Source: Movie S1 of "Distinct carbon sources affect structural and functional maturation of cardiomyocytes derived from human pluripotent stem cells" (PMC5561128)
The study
The authors differentiate human induced pluripotent stem cells (line DF19-9-11T.H) into cardiomyocytes for 15 days, then keep them up to 20 more days in media with different carbon sources (glucose, or no glucose with fatty acids, galactose or lactate), and compare metabolism, structure and function.

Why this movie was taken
It is one of two example recordings of calcium and contractility, comparing media. The label GLCM means the standard glucose-rich medium (RPMI + B27), the reference condition. Left: DIC (transmitted light) view. Right: green fluorescence of the same field, most likely the calcium dye Fluo-4 AM (brighter when calcium rises). Single cells or small clusters were plated on soft PDMS and filmed by confocal microscopy at 37 °C, at 100 frames per second or more. Playback speed, scale, culture day and whether the cell was electrically paced (10 V, 1 Hz) are not stated for this file.

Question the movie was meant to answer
In a cell kept in glucose medium, how do the calcium signal and the cell's shape behave over time?

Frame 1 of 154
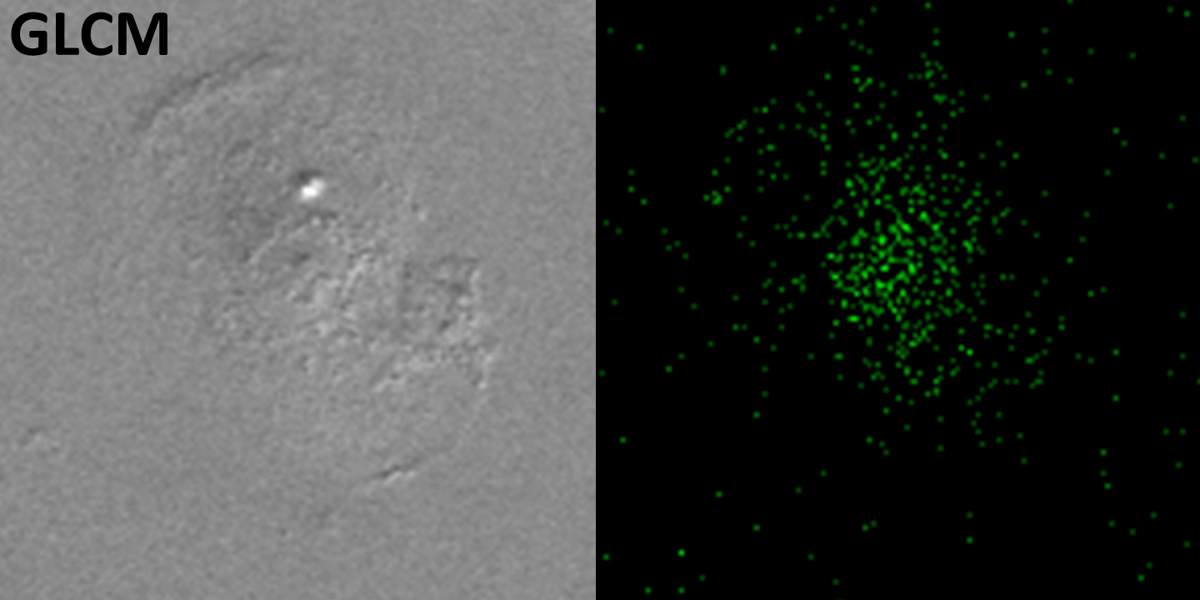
A cardiomyocyte derived from human induced pluripotent stem cells, or a small cluster of them, lies spread on soft PDMS, which gives enough for the cell to shorten visibly. In such cells an action potential opens L-type calcium channels, and the entering calcium triggers more release from the sarcoplasmic reticulum through ryanodine receptors. Calcium binds troponin C, letting myosin pull on actin. SERCA and the sodium-calcium exchanger then clear it, and the sarcomeres relax. Release is often less well coordinated in these immature cells than in adult ones, because they largely lack T-tubules. Both pumping and contraction depend on ATP, which cells in glucose medium are thought to make largely by glycolysis. The recording sets calcium against movement in this reference condition.

The cell is probably in diastole, with cytosolic calcium low: the presumed Fluo-4 gives only scattered points of signal, too sparse to read as local release events. These are densest over the granular middle of the cell, likely because it is thicker there and holds more dye, perhaps including the nucleus, while the flat margins seen in DIC are nearly dark. One frame cannot show whether the cell is shortened or relaxed, so this is the baseline for what follows.

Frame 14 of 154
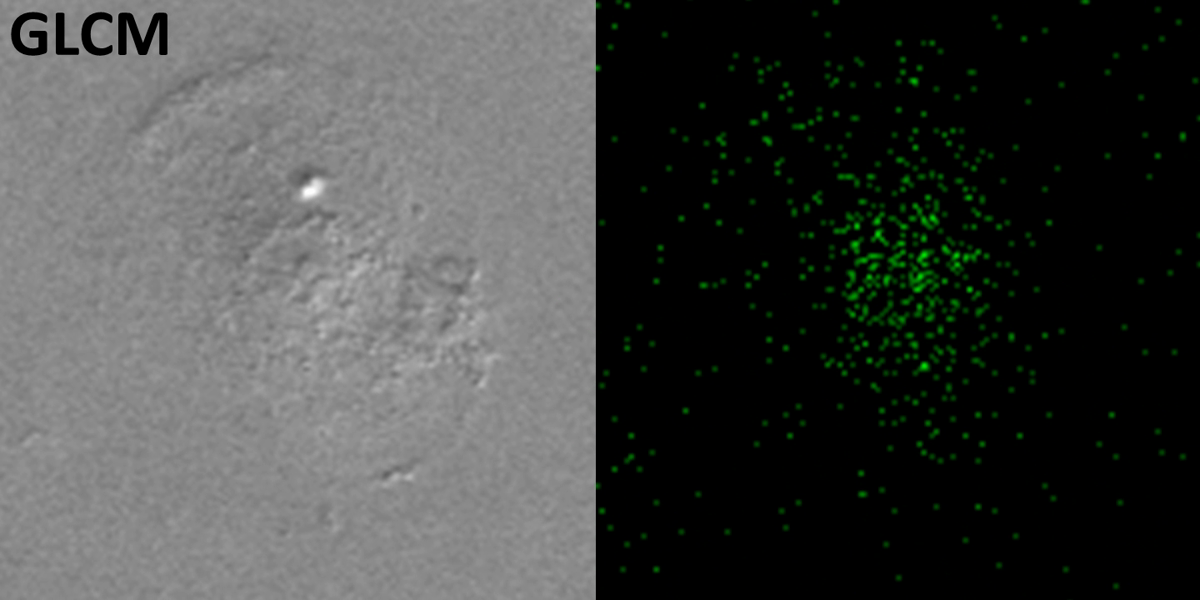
The cardiomyocyte stays at rest, with no calcium release and no beat over this interval. The presumed Fluo-4 signal remains sparse and densest over the thick middle of the cell, and its points reshuffle from frame to frame without a sustained rise or a travelling front, as expected from photon noise at low calcium. In DIC the curved upper margin, the lower edge and the bright granule hold their positions. The slight change in texture near the right-hand granules has no matching shift of the edges, so it is not convincing shortening.

Steady shape together with steady, low signal strengthens the earlier reading of diastole. Underneath, SERCA and the sodium-calcium exchanger are probably balancing the small calcium leak, leaving too little on troponin C to engage many cross-bridges. The quiet stretch cannot tell whether the cell is awaiting its own pacemaker depolarization or an external pulse.

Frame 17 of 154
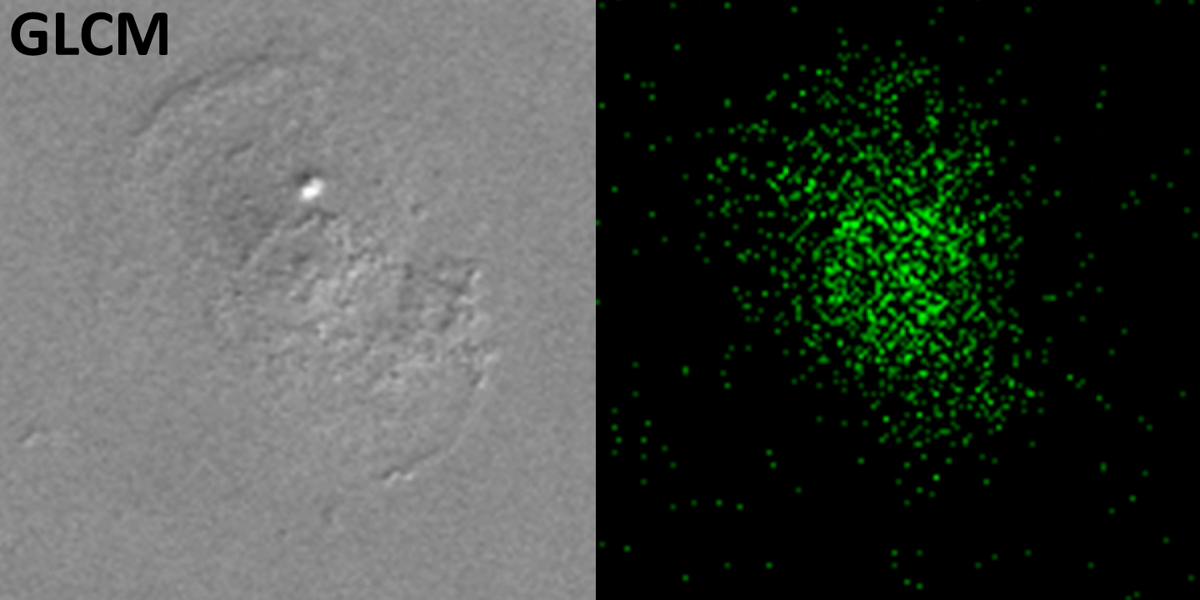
The cardiomyocyte has begun a calcium transient. The presumed Fluo-4 signal stays near its resting level through frame 16, then rises abruptly in frame 17, far beyond the earlier flicker. The thick middle remains brightest, but signal also rises toward the thin upper and lower margins, with no travelling front resolved. A rise this fast and widespread suggests that an action potential opened L-type channels across the membrane and triggered sarcoplasmic reticulum release at many sites almost together. A slow wave spreading from one spontaneous release site fits less well, though a fast wave could cross the cell between frames.

The cell has not clearly shortened: in DIC the bright granule and the outer edges hold their places, and the subtle granular texture changes are not convincing movement. Calcium leading shape is expected, because troponin C must bind calcium and cross-bridges must build force before the cell moves against the PDMS. The trigger, intrinsic or paced, remains unknown.

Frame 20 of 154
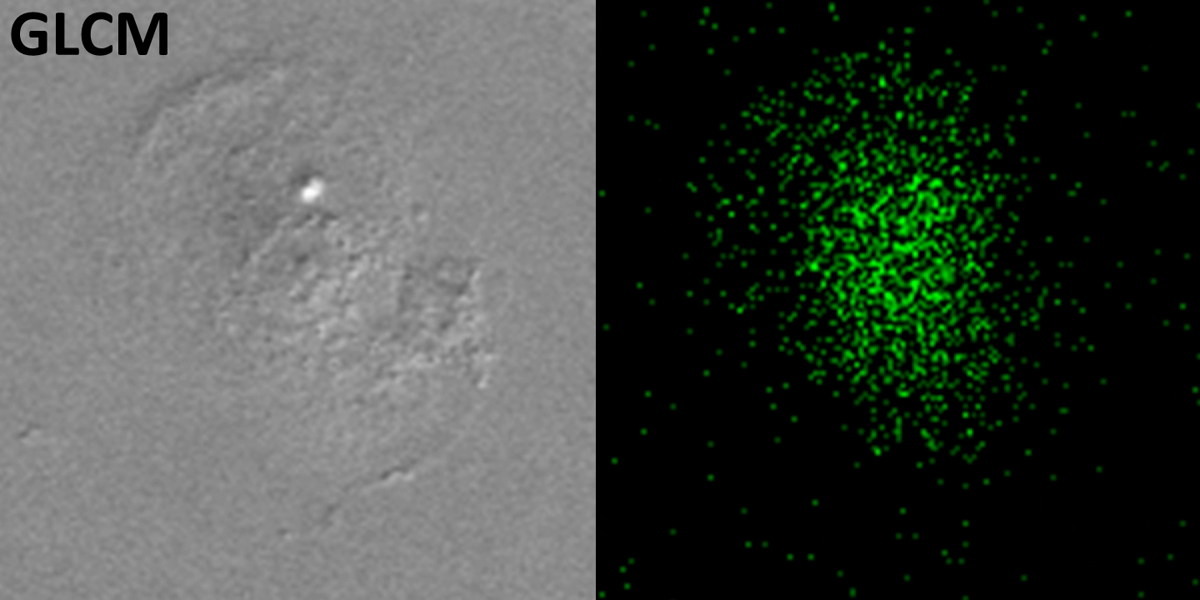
The cardiomyocyte holds its cytosolic calcium high and is just beginning to contract. The presumed Fluo-4 signal made about four fifths of its rise in frame 17 and creeps up a little further by frame 20. L-type entry and ryanodine-receptor release therefore probably still slightly outpace removal by SERCA and the sodium-calcium exchanger, although slow equilibration of calcium with buffers and dye could also round off the top. The middle stays brightest, and there is still no travelling front.

In DIC, the opposite ends of the cell start to move toward each other at about frames 19 to 20, by a fraction of a percent of its length, and the bright granule starts to shift toward the cell's middle. The movement is only just larger than its scatter at rest, so it marks an onset rather than a strong pull. The line along the lower margin varies in length no more than it did before the beat, so it does not report tension. Movement following calcium by two to three frames is the expected order: troponin C must bind calcium, and cross-bridges must build force, before the cell can deform the soft PDMS.

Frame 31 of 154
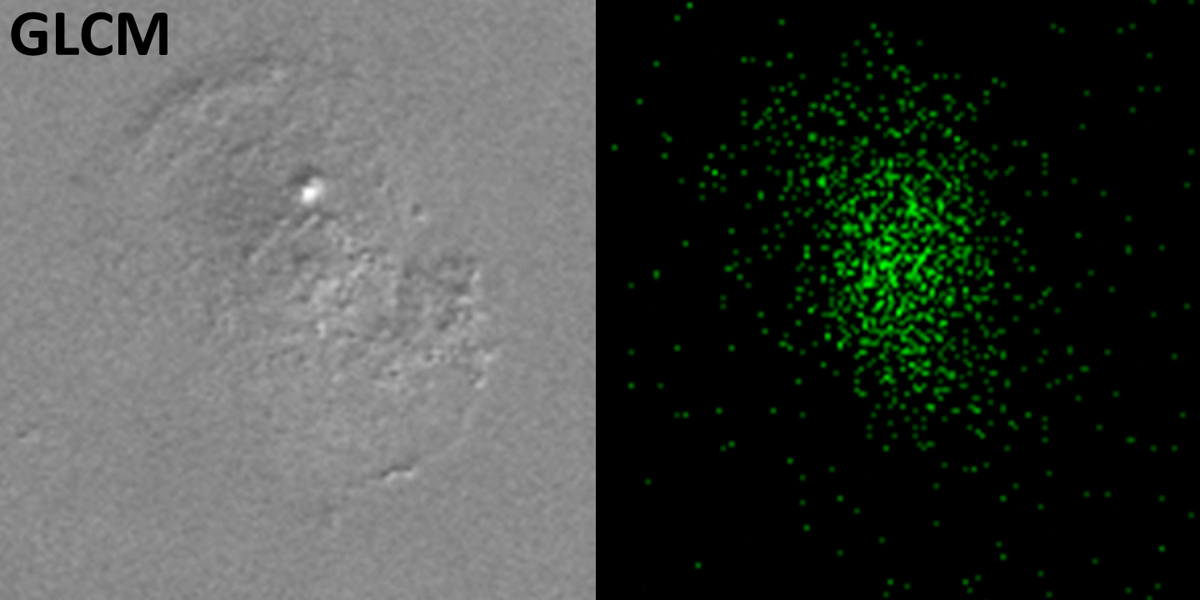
The cardiomyocyte reaches peak contraction and then begins to relax while it clears calcium. In DIC both ends of the cell, and the granule, are drawn toward its middle, and the shortening grows to about 1 % of cell length at frames 27 to 29 before easing to roughly two thirds of that by frame 31. Marks on the substrate beyond the cell do not converge and recoil in step with it, so contraction explains the pattern better than a focus change. The deformation is small, probably because this spread cell is held by its adhesions to the PDMS.

The presumed Fluo-4 signal is highest at about frames 21 to 26 and falls from frame 27 or 28, so calcium is already declining when shortening peaks; cross-bridges take time to build and lose force. The upstroke took about one frame, but the decline is gradual, since SERCA and the sodium-calcium exchanger must move calcium uphill. By frame 31 the thin margins have lost about two thirds of their rise and the thick middle only about one third. Because each is compared with its own peak, thickness alone does not explain this lag. The nucleus may contribute: in rat ventricular cells, nuclear calcium decays more slowly than cytoplasmic calcium (PMC6373492).

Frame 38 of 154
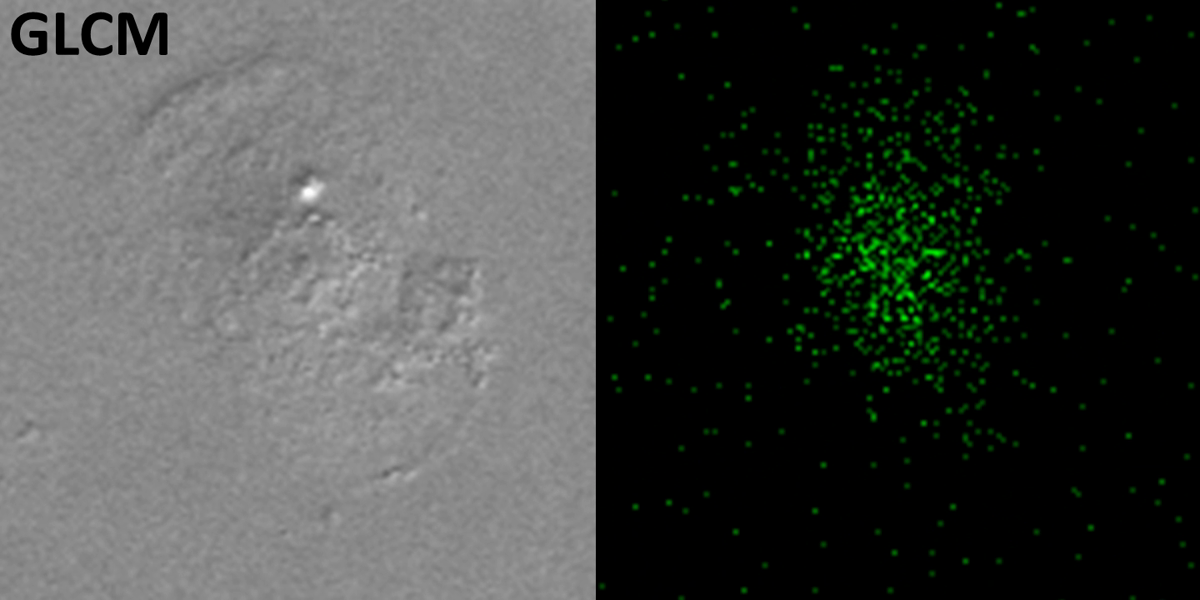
The cardiomyocyte relaxes as calcium leaves. In DIC its two ends move back outward, and shortening falls from about half of its maximum at frame 32 to about a fifth by frames 36 to 38. Most of this re-lengthening is complete by about frame 34 to 36, after which it slows. As calcium comes off troponin C, fewer cross-bridges hold tension, and the strained PDMS and the cell's own elastic elements probably pull the margins back. The granule lags and is still displaced, so it is probably not rigidly tied to the contractile lattice.

The presumed Fluo-4 signal keeps thinning, with no second rise that would suggest renewed release. By frame 38 the margins are within about a tenth of rest, while the thick middle still holds about a fifth of its rise. SERCA is probably returning calcium to the sarcoplasmic reticulum while the sodium-calcium exchanger extrudes some. Human iPSC-derived cardiomyocytes have less SERCA and slower uptake than adult cells (PMC4586503), but with no time scale here, this decay cannot be called slow, and dye buffering also prolongs it.

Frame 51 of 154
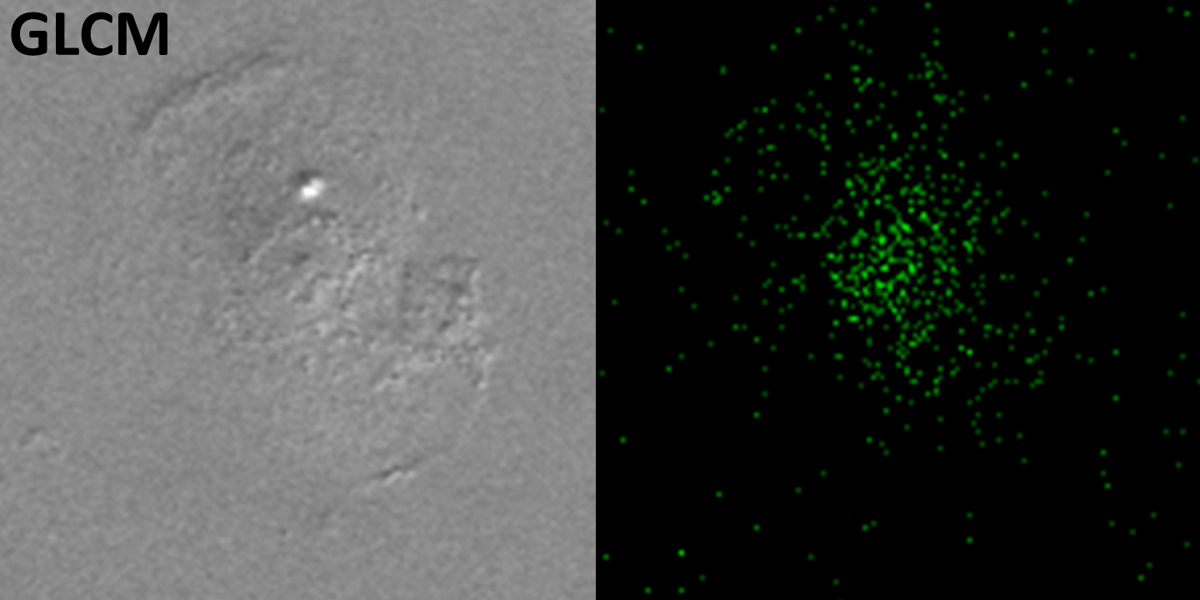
The cardiomyocyte completes its cycle: calcium and shape both return to rest. The presumed Fluo-4 signal over the thick middle loses its last fifth more slowly than before and is indistinguishable from its resting level by about frames 45 to 46, a little after the margins. Slowing is expected, since SERCA works more slowly as free calcium falls, while calcium coming off troponin, other buffers and the dye partly replaces what is removed. In DIC the ends of the cell are back at their resting positions by about frames 41 to 42. Brief bright clusters at the edge of the middle do not spread, so they are not convincing sparks.

Frame 50 only holds the one before it, and frame 51 repeats frame 1, down to the random photon speckle that a living cell cannot reproduce. The recording has therefore been restarted, and the state in frame 51 is the original diastole before the beat. The full cycle ends at frame 49 with the cell at rest, which leaves unknown how long it would have waited for the next beat.

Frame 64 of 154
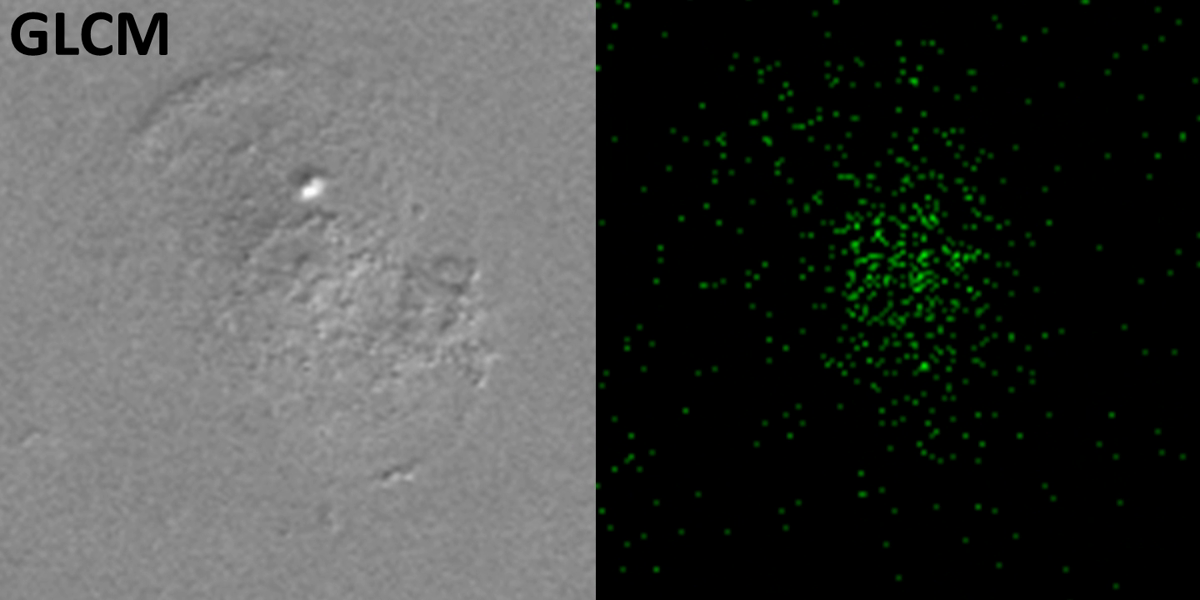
The cardiomyocyte is shown again in the diastole before its beat: frames 51 to 64 repeat frames 1 to 14, so this is a baseline and not the tail of the calcium decay. The presumed Fluo-4 signal stays low and flat, with no release, and the ends of the cell hold their positions to within about a tenth of a percent of its length. Calcium leak is probably balanced by SERCA and the sodium-calcium exchanger, with few cross-bridges engaged.

Taken together, these resting frames show what single frames hide. The signal over the thick middle is about three times that of the surrounding cytoplasm, and a small spot near the middle's edge is brighter still on average. A spot that persists through rest is more likely a thicker place or a dye-rich compartment than a calcium spark, which would come and go. Because this is the same stretch of recording, it adds no information on recovery of ryanodine receptors or store refilling.

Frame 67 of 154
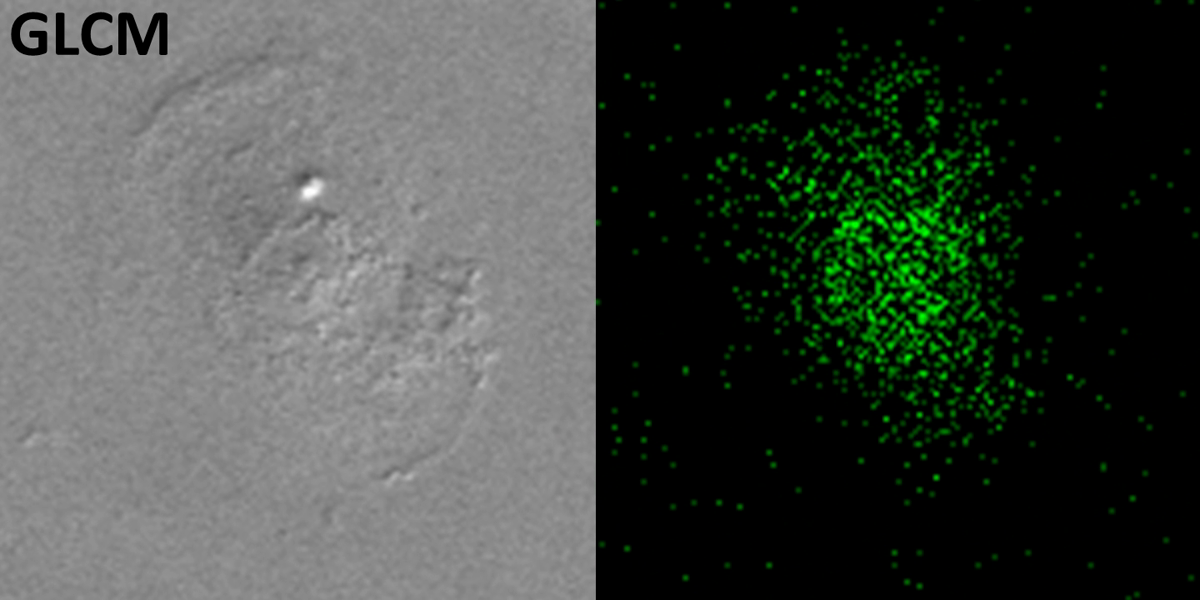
The cardiomyocyte's one recorded calcium transient starts again: frames 65 to 67 repeat frames 15 to 17, so this is a replay and not a second beat. It gives no interval between beats, no sign of store reloading and no evidence for pacing or automaticity.

Seen again, the upstroke in frame 67 already carries the presumed Fluo-4 signal through about four fifths of its full rise. The thin margins reach as large a share of their own peak as the thick middle does, and no part of the cell leads. This fits an action potential opening L-type channels and triggering ryanodine receptors at many sites, rather than a slow wave from one site. Without T-tubules, which human iPSC-derived cardiomyocytes lack (PMC4586503), calcium might be expected to rise first beneath the surface membrane. Such a lag is not resolved here, perhaps because the cell is thin or because it falls within one frame. The cell has not yet moved: its ends are where they were at rest, so calcium leads shape.

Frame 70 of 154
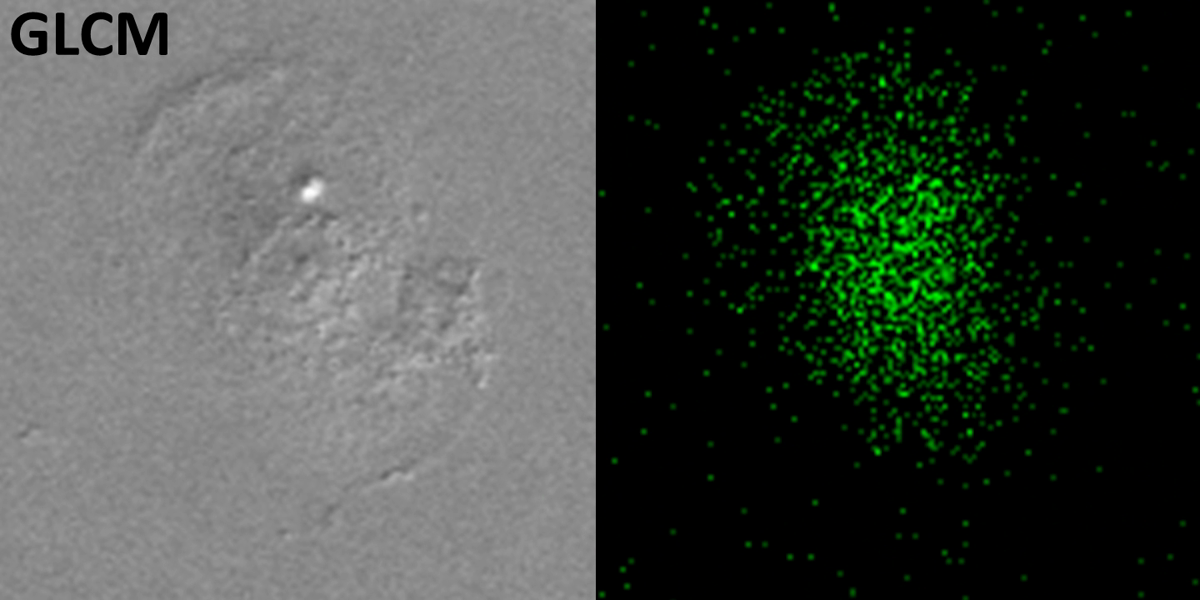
The cardiomyocyte is again shown starting to contract, in the same frames as before (68 to 70 repeat 18 to 20). The presumed Fluo-4 signal is not quite flat after its jump but climbs from about four fifths to nearly all of its full rise, so release probably still slightly exceeds removal by SERCA and the sodium-calcium exchanger during these frames.

In DIC the two ends of the cell begin to approach each other by about frame 69 to 70, two to three frames after calcium jumps. The movement is at the limit of what can be separated from noise, but it is directed inward from opposite sides, as pulling cross-bridges would produce and a sideways drift would not. In other human iPSC-derived cardiomyocytes, contraction also starts only after calcium has begun to rise (PMC5754453). The replay shows the same event twice and so does not confirm its timing independently.

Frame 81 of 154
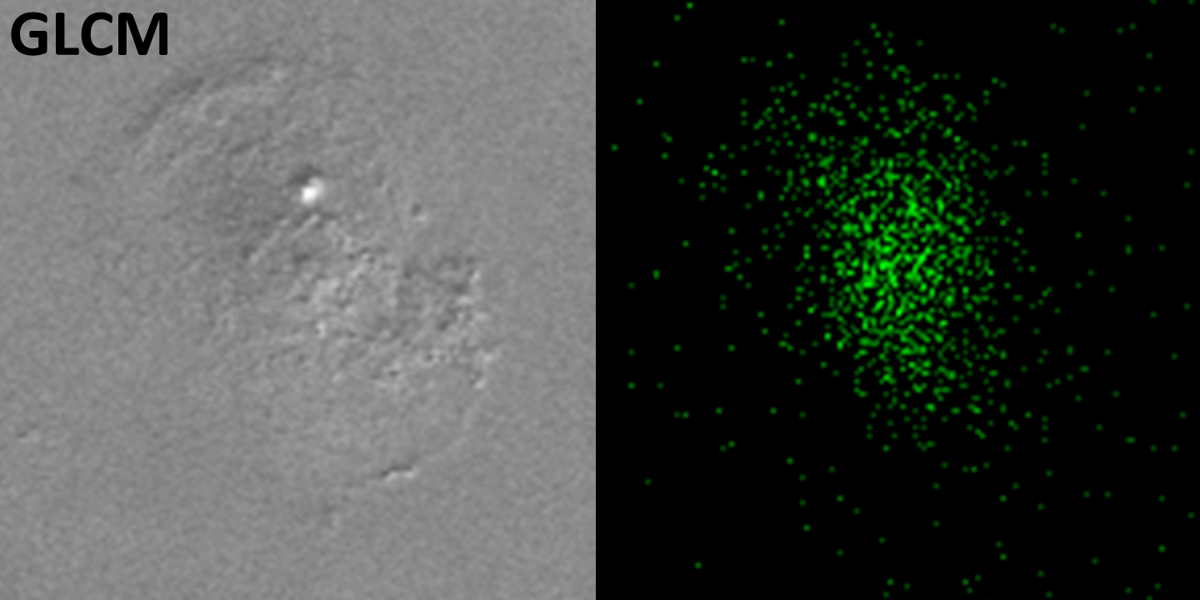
The cardiomyocyte passes again through peak contraction into early relaxation, in frames that repeat 21 to 31. Its two ends draw together by about 1 % of cell length, most strongly at frames 77 to 79, and have begun to separate by frame 81. The displacement points toward a nearly still region in the middle from all sides, so the cell contracts as one unit even though its myofibrils cannot be seen.

The presumed Fluo-4 signal is highest at about frames 71 to 76 and is already falling when shortening peaks. L-type channels are probably inactivating and ryanodine-receptor release ending, leaving SERCA and the sodium-calcium exchanger to dominate, while cross-bridges formed at high calcium still carry force. The margins lose their rise ahead of the thick middle, each judged against its own peak. A nucleus in the middle could hold calcium longer, but no nuclear marker shows where it is. Because this is the same beat, the matching time course says nothing about how reproducible the cell's calcium handling is.

